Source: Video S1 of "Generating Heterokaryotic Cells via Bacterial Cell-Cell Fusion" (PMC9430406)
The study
The authors work with L-forms (cells that live without a cell wall) of the actinobacterium Kitasatospora viridifaciens. They mix two marked strains, one with EGFP and apramycin resistance, the other with mCherry and hygromycin resistance, induce fusion, and test what affects it.

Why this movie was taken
To follow individual cells from colonies selected on both antibiotics after a fusion experiment. They were precultured for 3 days and filmed in liquid medium with both antibiotics, in a 96-well plate at 30°C, on an automated microscope (63× dry objective). Panels, left to right: bright-field, EGFP (green), mCherry (red), overlay of green and red. Both proteins are made constitutively; each reports the marker set of one parent strain. The paper states one image every 10 min for 16 h, but the file has 120 frames, so exact timing is unsure. Scale bar length is not stated for this movie.

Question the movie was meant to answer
Are these cells viable, and how do their shape, number and fluorescence behave over time?

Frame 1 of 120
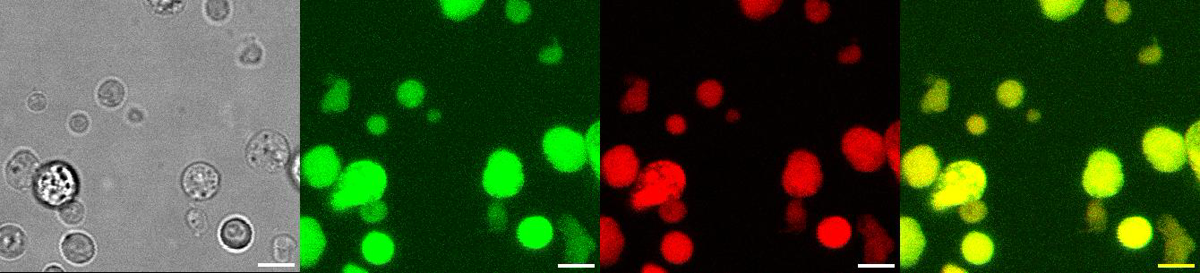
These are wall-less L-form cells of *Kitasatospora viridifaciens*, each enclosed only by its membrane. Without a peptidoglycan wall to set their shape, they round up and differ widely in size. L-forms generally proliferate without the FtsZ division machinery: excess membrane synthesis lets the surface deform, then bleb, tubulate or split, often into unequal progeny. An exposed membrane also allows two cells to fuse and pool cytoplasm and chromosomes, which walled bacteria normally cannot do.

Every clearly fluorescent cell here contains both EGFP and mCherry, from the smallest spheres to the largest, as expected if these descendants of a fusion carry both parental marker sets. Both proteins fill the cell bodies, consistent with mixed cytoplasm. Co-expression alone cannot tell whether the parental chromosomes remain separate or have recombined, and the fusion itself happened before filming.

Cells differ in brightness, probably through differences in thickness, focus and protein content. Several larger cells look granular in bright-field, and one is densely mottled, perhaps with internal vesicles or early deterioration. Retained fluorescent protein suggests largely intact membranes, but it does not prove viability. The test is whether cells grow, deform and multiply under both antibiotics while keeping both reporters.

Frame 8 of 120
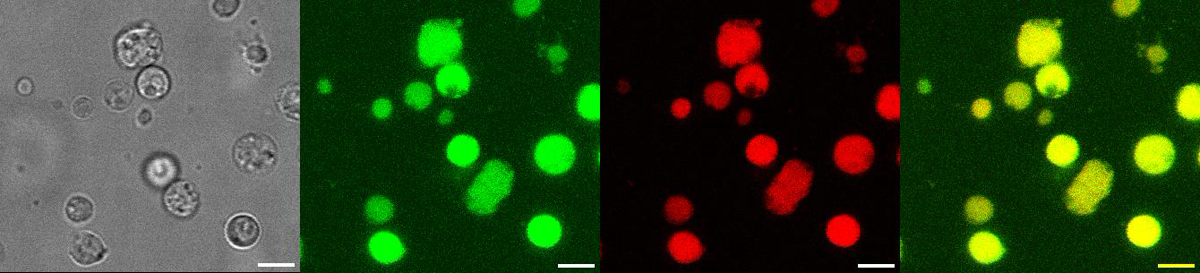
Most of the turnover here is cells drifting through the liquid, including the densely mottled one, so changing counts say nothing yet about growth or death. Cells that stay put, such as the large granular sphere and the round bright cell below it, keep their size and both reporters. Their membranes are holding, but they show no clear growth or division.

The small, angular cell near the upper right does change: its surface shifts, and by now thin projections and small blebs extend from its body. Without a wall, excess membrane could produce such protrusions as a step toward progeny, though membrane damage could look similar. None has visibly become an independent cell.

One larger, drifting cell has a region that excludes both proteins, probably an internal vesicle. A small cell at the left shows EGFP but barely any mCherry, perhaps from low expression or weak detection rather than marker loss. Lobed fluorescence in drifting cells that are round in bright-field probably reflects motion, not division.

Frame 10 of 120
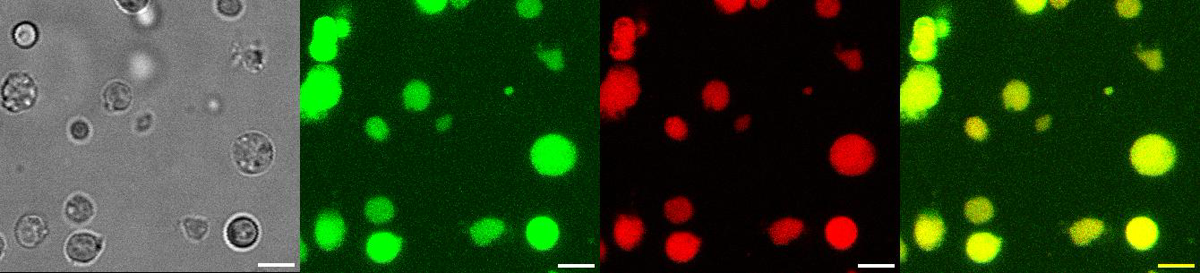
The L-forms that remain near the bottom of the well keep their volume and both reporters, so their membranes still hold, but none has clearly grown or divided. The large granular sphere spreads slightly wider in fluorescence but not in bright-field, which points to movement or focus rather than growth.

Contact alone is not making these cells fuse. The dim and bright neighbours at the lower left stay close, yet their EGFP and mCherry levels remain unequal, so they have not pooled cytoplasm. A drifting cell also came up beside the angular, blebbing cell and left again. Membranes must be brought very close and destabilised to merge, and electrostatic repulsion and hydration probably help keep them apart.

The blebbing cell retains its projections, and both proteins now fill a wedge-shaped body; no progeny has clearly separated. The bright lower-left cell carries a small pointed bump whose position shifts, probably as the cell rotates. It could be an early bleb, but it stays attached.

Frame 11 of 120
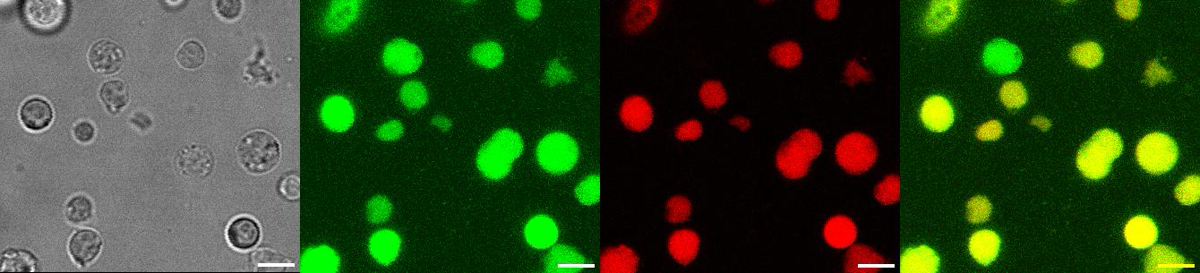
A cell has drifted in that breaks the pattern of shared markers: the large granular sphere at the upper left is strongly EGFP-positive but shows no clear mCherry, while dimmer cells around it show both. Weak detection is therefore a poor explanation. It may have lost or silenced the mCherry marker, perhaps through uneven partitioning of multiple chromosomes, or it may be an unfused survivor. Because the channels are probably taken in sequence, drift before the mCherry exposure is still possible. The cell just below it keeps both reporters, so there is no sign that the two have exchanged cytoplasm.

The blebbing cell at the upper right has become more ragged and branched, with dim fluorescence. Its membrane is still remodelling, but no progeny has separated, and deterioration now looks as plausible as proliferation. At the lower left, the bright cell's bump now points downward and remains attached. The two-lobed fluorescent body beside the large right-hand sphere is a single round cell in bright-field, so motion is likelier than division.

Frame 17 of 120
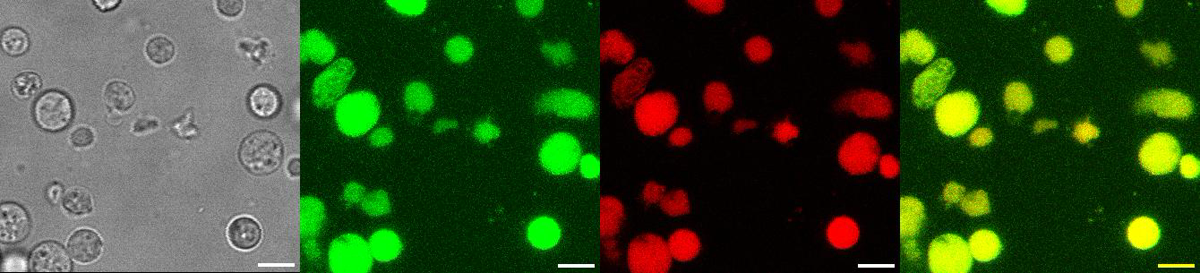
The L-forms that stay near the well bottom keep their membranes and both reporters, but they do not all behave alike. The large right-hand sphere and the bright cell below it keep their size. The dim oval cell left of centre is swelling: its mCherry-filled body is about a tenth wider than in the opening frames and no dimmer, so it is probably adding cytoplasm rather than just flattening or taking up water. It keeps a pale lobe on its underside through most of the interval, probably a vacuole or a bleb with little cytoplasm. The extra cells present now have drifted in. A large EGFP-only cell, probably the same one, was still without mCherry one frame later before it left. This weakens the drift explanation and favours real marker loss, silencing or an unfused survivor.

The bright lower-left cell lost its pointed bump without releasing a daughter, so the bump either retracted or rotated out of view.

The ragged upper-right cell persists without separating progeny, and a second spiky cell with both reporters has drifted in near the centre. A large arrival lies against a small mCherry-richer cell, yet their reporter balances remain distinct: no sign of fusion.

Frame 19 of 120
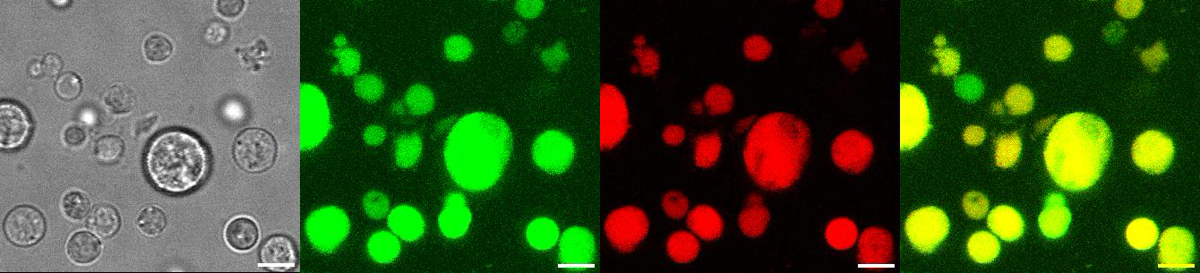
Cells drifting in, not division, raise the count: a very large granular L-form with both reporters now lies near the centre. Its size could reflect growth or fusion without division, but neither was seen here. The resident right-hand sphere and lower-right cell have not measurably grown.

A smaller EGFP-positive cell at the upper left has no clear mCherry, although similarly dim neighbours show both. Marker imbalance therefore recurs, consistent with marker loss, silencing or surviving parental cells; drift between exposures could still explain this single sighting.

An EGFP-rich cell touched the dim oval cell and moved on, leaving their reporter balances distinct, so they did not fuse. The oval cell's faint lobe now appears at its lower left, and its weak fluorescence favours a thin, attached bleb over a vacuole. A cluster of small, joined bodies with both reporters has also drifted in. It resembles L-form progeny but arrived already formed. The ragged upper-right cell keeps changing outline without releasing a visible daughter.

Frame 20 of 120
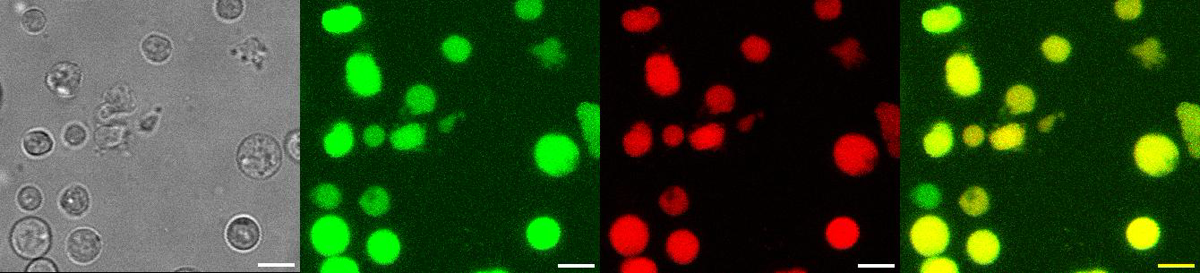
The wall-less membrane can change shape very quickly: the newly arrived cell below the dim oval one, rounded a frame ago, is now a blocky body with an uneven lower edge. Both reporters still fill it, so it has not lysed. Excess membrane or adhesion to the well could pull it out of round. The oval cell pressed against it keeps its own smooth fluorescent body with the protein-poor lobe, and the two show no evidence of fusion.

The very large granular L-form has left the centre, most likely carried off by the liquid: it leaves no ghost or debris, and EGFP around its former position does not rise as it might after lysis. The resident right-hand sphere and lower-right cell still show no growth.

The small spindle-shaped cell is now clearer, with a thin tail ending in a slight swelling. Both reporters enter the tail, so it probably shares cytoplasm with the body. This resembles the tubulation by which excess membrane can produce L-form progeny, but nothing has pinched off.

An EGFP-positive cell without clear mCherry now lies at the lower left, perhaps the one seen earlier. Its similarly dim neighbour has mCherry, again favouring marker loss, silencing or an unfused survivor. That neighbour retains a protein-poor patch, probably an internal vesicle.

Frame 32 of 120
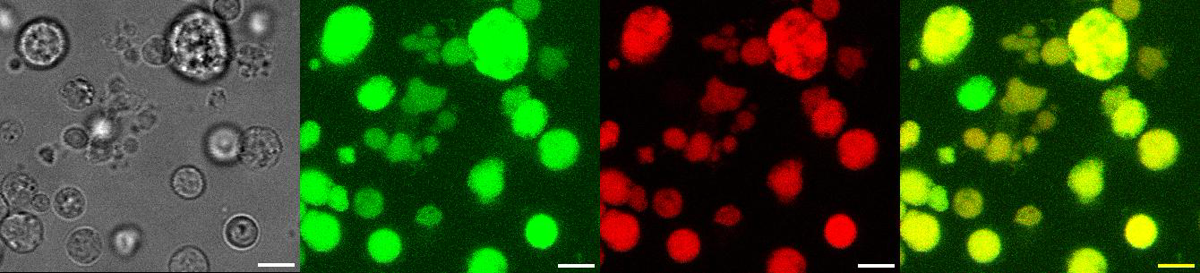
The first clear birth of progeny comes from the central group. The lower ragged cell draws out a lobe that, by frame 26, has become a small round body with its own outline beside the mother; more blebs follow below. Each carries EGFP and mCherry, so cytoplasm and sealed membrane enclose it. This blebbing fits the FtsZ-independent release of small daughters known for L-forms of this species [PMC6279842]. Only regrowth would show that the daughters inherited chromosomes. The mother rounds up again afterwards, as expected if shedding used up spare membrane. The oval cell above it has meanwhile swollen and become angular. Its protein-poor lobe now indents the fluorescent body, as a vesicle would.

A similar change occurs near the top, where an irregular arrival beside a resident round cell becomes a string of small bodies with both reporters.

The right-hand sphere and lower-right cell still do not grow, whereas the dim lower-left cell has widened by more than a tenth since the start. A drifting cell pressed against the right-hand sphere, yet the sphere kept its size, so they did not fuse. Another strongly EGFP-positive cell lacks clear mCherry although dimmer neighbours show it. The giant cell, another arrival, has protein-poor patches, probably internal vesicles.

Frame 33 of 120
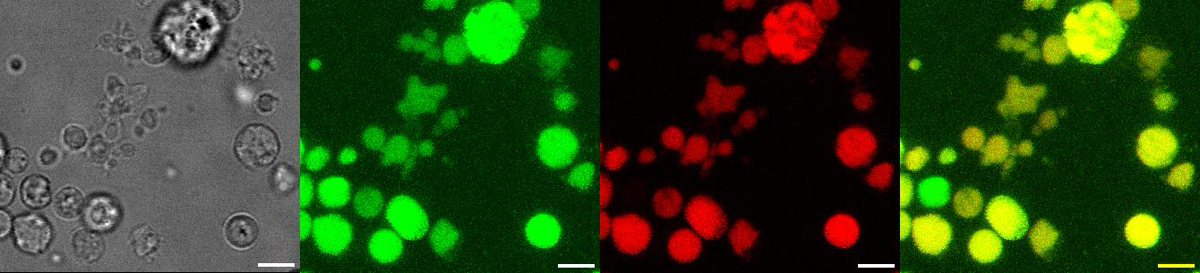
The central group keeps remodelling its surface, while its membranes still hold in cytoplasm. The upper L-form, an oval cell that had swollen and turned angular, was already cornered a frame ago and is now star-shaped, with several blunt arms. EGFP and mCherry both fill the arms, so this is real deformation of a shared cytoplasm, and retained protein argues against lysis. Concave sides mean more membrane than a sphere of that volume needs, either from excess lipid synthesis, the usual driver of L-form proliferation, or from water loss.

Below it, the small bodies stay clustered, which supports local origin over chance drift. One now has a thin, faint tail carrying both reporters, and a small sphere beside it has a dim new lobe. Neither has visibly detached, and within one frame none can be seen to enlarge, so viable progeny remain unproven.

Other bright cells were exchanged by drift, without debris. An EGFP-positive cell without clear mCherry now lies at the lower left. The resident right-hand cells remain unchanged.

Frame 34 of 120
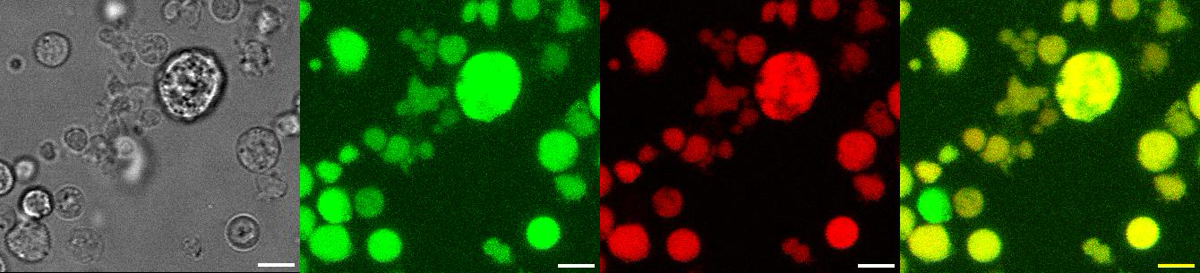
The wall-less membranes keep remodelling, and some deformations look reversible. The ragged upper-right L-form, three-lobed a frame ago, is now a more compact body with one small lobe and both reporters; the lobes retracted or turned out of view, with no clear daughter released. The star-shaped cell keeps its arms but in a less regular arrangement. Below it, the small bodies remain clustered, but the thin tail is no longer distinct. None has clearly grown, so their viability is still unproven.

The EGFP-positive cell at the lower left has stayed and again lacks clear mCherry, while its dimmer neighbour shows both. Persistence in place makes drift between exposures unlikely and favours marker loss, silencing or an unfused survivor. It lies against a large double-positive sphere without gaining visible mCherry, so there is no sign of cytoplasmic mixing.

The giant cell has drifted down beside the star-shaped one. Its protein-poor patches have shifted, probably through rotation or moving internal vesicles. The resident right-hand cells still do not measurably grow.

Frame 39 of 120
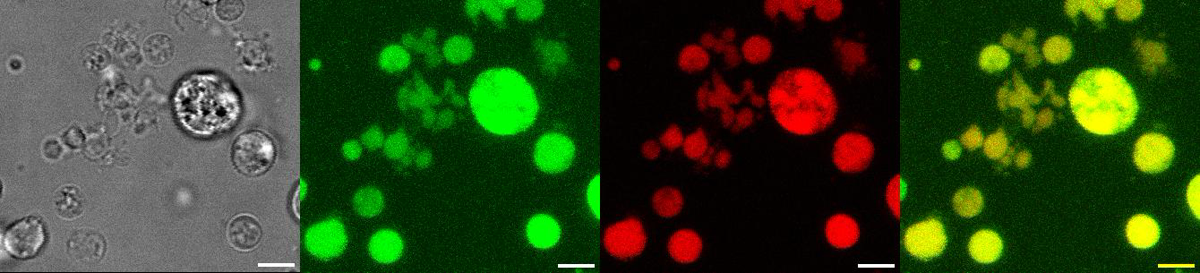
The star-shaped L-form continues to turn its excess membrane into lobes. Over this interval its broad arms lose definition and narrow gaps appear, leaving a lobed mass beside a branched chain of small bodies. Both parts keep EGFP and mCherry, so membrane still encloses the cytoplasm. The gradual change and continued clustering favour local remodelling over drift, although some pieces were already nearby and thin tethers may remain. This fits FtsZ-independent shedding of unequal progeny, but stress-driven fragmentation would look similar, and no piece has clearly grown. The small cluster below persists with little change.

The EGFP-only cell still lacked clear mCherry one frame later, then disappeared without visible debris, probably by drifting away. The giant cell stays beside the remodelling group, but the two keep very different reporter brightness, so there is no sign of fusion. Its protein-poor patches keep rearranging, as internal vesicles might. The resident right-hand cells hold their size and both reporters, intact but not measurably growing.

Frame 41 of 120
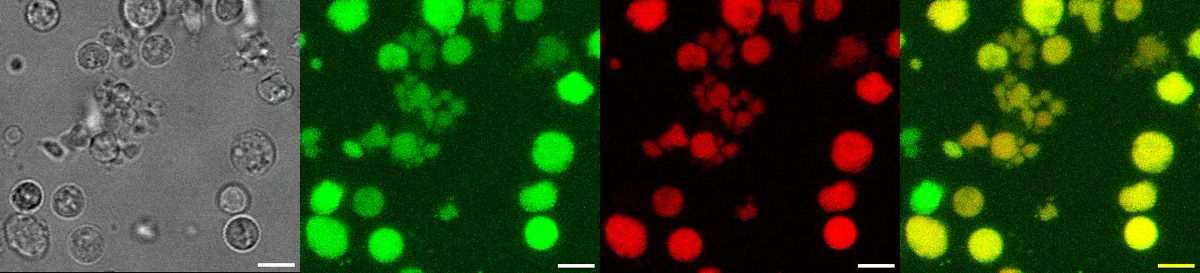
The central L-forms continue to break up into rounded lobes and small bodies. The formerly star-shaped mass loses its remaining arms and, by now, looks like a tight cluster of small spheres, each with both EGFP and mCherry. Beads of this kind are what a wall-less membrane with excess area tends to form, because once tubes or arms narrow, membrane tension and curvature favour small spheres. The retained proteins argue against lysis, but tethers may remain and no sphere has clearly grown. Deformation also reaches a cell that had stayed quiet: the small, mCherry-rich sphere left of the group, resident and mostly round since the first frame, is now three-cornered and slightly larger. Its EGFP-richer neighbour becomes spindle-shaped, though rotation could contribute there.

The giant cell is gone within one frame without a ghost or debris, so it probably drifted off. An EGFP-only cell arrives at the lower left and stays for two frames, first touching a dim double-positive cell. Their reporter balances stay distinct, so contact again brings no visible fusion. Other newcomers arrive by drift, and the resident right-hand cells remain intact without measurable growth.

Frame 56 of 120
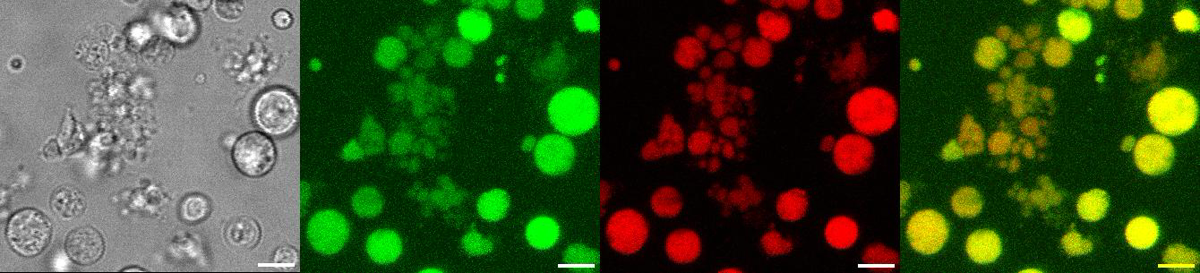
The central L-forms are growing as well as dividing. The tight cluster loosens into a wider patch, from about twenty bodies to nearly thirty. Across the patch, the mCherry-filled area and the total mCherry both rise by about a quarter, while brightness per area holds. Cutting up existing cytoplasm would only share out the protein already there, so these cells are probably making more. The rise builds gradually in place, although some drift can contribute. EGFP does not keep pace, and the bodies look dimmer in it.

The three-cornered resident left of the patch enlarges into a tall, pointed body. It and its small attached neighbour gain about half as much mCherry again, the clearest growth of one deforming cell so far. The ragged upper-right cell now resembles a cluster of granules around an mCherry-positive core. Its mCherry also rises, which favours shedding of small blebs over deterioration.

A ragged double-positive cluster below the patch appeared within two frames, too abruptly to be likely growth, and then stayed.

A larger sphere settles against the resident right-hand sphere, yet both keep separate outlines and volumes, so there is no fusion. The resident later gains a small neighbour carrying both reporters, either a bud or a newcomer. Its own size is unchanged.

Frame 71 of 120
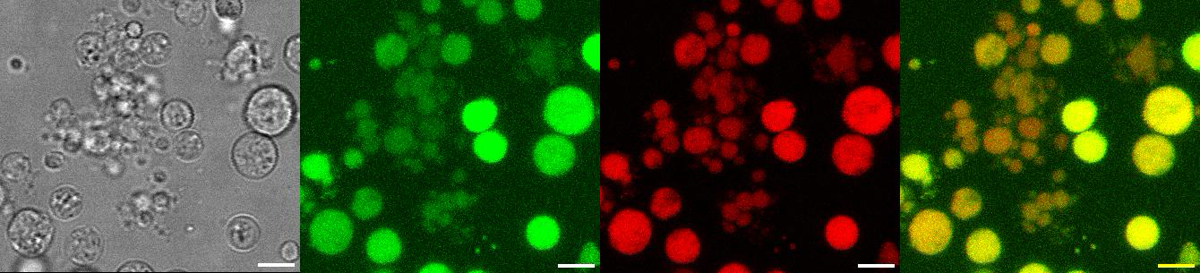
Growth is followed by division in one traceable L-form. The small resident sphere that became three-cornered and then enlarged turns ragged early in this interval and splits between frames 57 and 66 into a string of at least three round bodies with mCherry and fainter EGFP. Together with a small neighbour, these hold about twice the mCherry present before the enlargement, so new protein was made as the cell divided. No septum is visible; the body goes through lobes and narrow necks, as expected of FtsZ-independent division in which growing membrane outruns volume. The ragged cluster below also resolves into a few rounded bodies, with mCherry rising modestly.

Some undivided spheres grow too. The dim lower-left cell is by now nearly a fifth wider than at the start, and the large sphere below it has widened by almost a tenth since it settled, while the right-hand sphere has not changed.

The small neighbour of the right-hand resident stays dim, never grows, and is gone after two bright cells move in beside it. It was probably displaced; absorption cannot be excluded, because so little volume would not visibly enlarge the resident. Those two bright arrivals touch, separate and touch again without merging. The ragged upper-right cell still holds mCherry in an angular body, so it has not lysed.

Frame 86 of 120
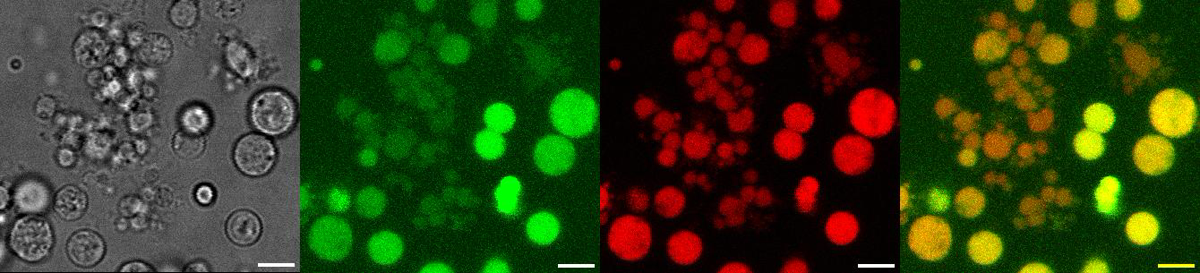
The fragmented L-forms keep growing while fewer new divisions are seen. The central bodies look rounder and better separated, and their total mCherry rises by about a tenth. The lower cluster opens into distinct spheres and gains about a third, through growth and perhaps some neighbours drifting in. Relaxation of membrane alone would separate the bodies but not add protein. The resident right-hand spheres keep their size.

EGFP falls in the fragments and in most residents while mCherry holds or rises, and drifting newcomers stay EGFP-bright. Bleaching during repeated exposure is likely, since even a tiny sphere that does not grow loses EGFP. Growth should add to it by diluting EGFP that is not replaced. Acidified cytoplasm could also dim EGFP, which is more acid-sensitive than mCherry. Leakage should lower both proteins, so it fits poorly.

A third bright cell joins the touching pair beside the central group and leaves again; the pair remains two separate spheres. The lobed EGFP body at lower right is a newcomer, round in bright-field, so motion explains it better than division. The ragged upper-right cell keeps an mCherry-positive core among dim specks and still gains mCherry, favouring slow growth with shedding over deterioration.

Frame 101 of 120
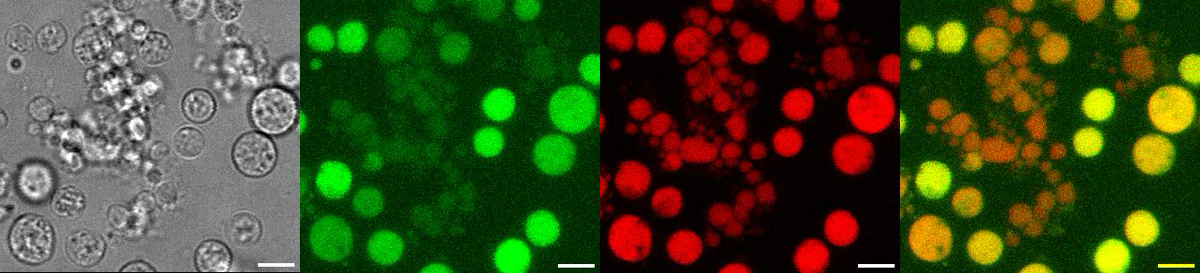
New division has slowed, but growth has not clearly stopped. mCherry in the main central groups still rises by roughly a tenth to a fifth, whereas the lower cluster levels off as its spheres loosen and shift. At the lower edge of the central group, a large round body turns angular and by the middle of the interval stretches into a bar. mCherry fills it without a visible boundary, so it is more likely one deforming cell than spheres pressed side by side, repeating the change of shape that preceded fragmentation earlier.

EGFP keeps fading relative to mCherry, most in the fragments. Time in the field does not explain the differences alone: the large lower-left sphere settled later than the right-hand one, yet it has grown and lost more EGFP, while the right-hand sphere has neither grown nor faded as much. Bleaching plus dilution by growth, with EGFP poorly replaced, fits better, and stable mCherry argues against leakage.

The touching bright pair spends most of the interval apart, touches briefly at frame 100 and parts again, so even long contact did not lead to fusion. The lobed newcomer changed outline in every sighting and left while staying round in bright-field, confirming motion rather than division. The ragged upper-right cell keeps its dim mCherry core.

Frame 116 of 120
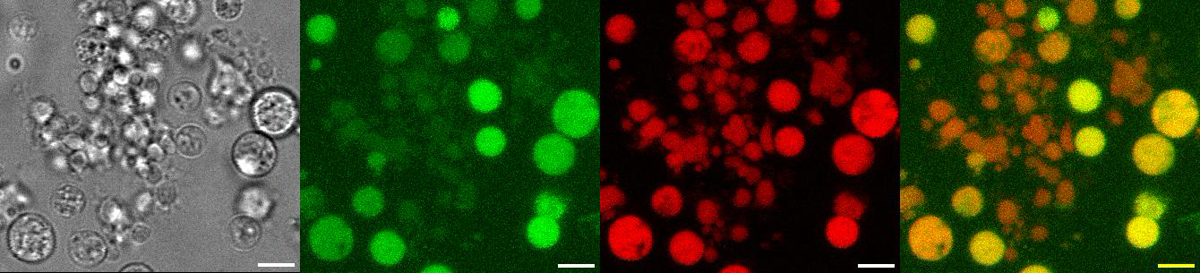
The ragged upper-right L-form is spreading again. Its compact mCherry-positive core turns lobed midway through the interval, small pieces lie beside it, and by now it is a broader, star-shaped body close to the large right-hand sphere. It holds more mCherry than earlier in the movie, so its membrane is intact and new protein has probably been made, although flattening or a shift into focus could add to the apparent enlargement. Renewed membrane excess would explain the arms. Its EGFP stays faint.

The bar-like body in the central group breaks its outline into lobes and becomes a ragged mass against its neighbours, so it looks like one cell deforming toward another round of fragmentation; whether any lobe has pinched off is not clear. Total mCherry in the central group levels off here, so growth has slowed or reached balance with bleaching.

The bright central pair stays in contact for about eight frames, then separates without merging. The large sphere keeps its size while its protein-poor patches rearrange, probably as internal vesicles move or the cell rotates. L-forms of this species form such vesicles by folding membrane inward [PMC9500057]. A ragged double-positive cell at the left edge extends and loses projections, probably another membrane remodelling.

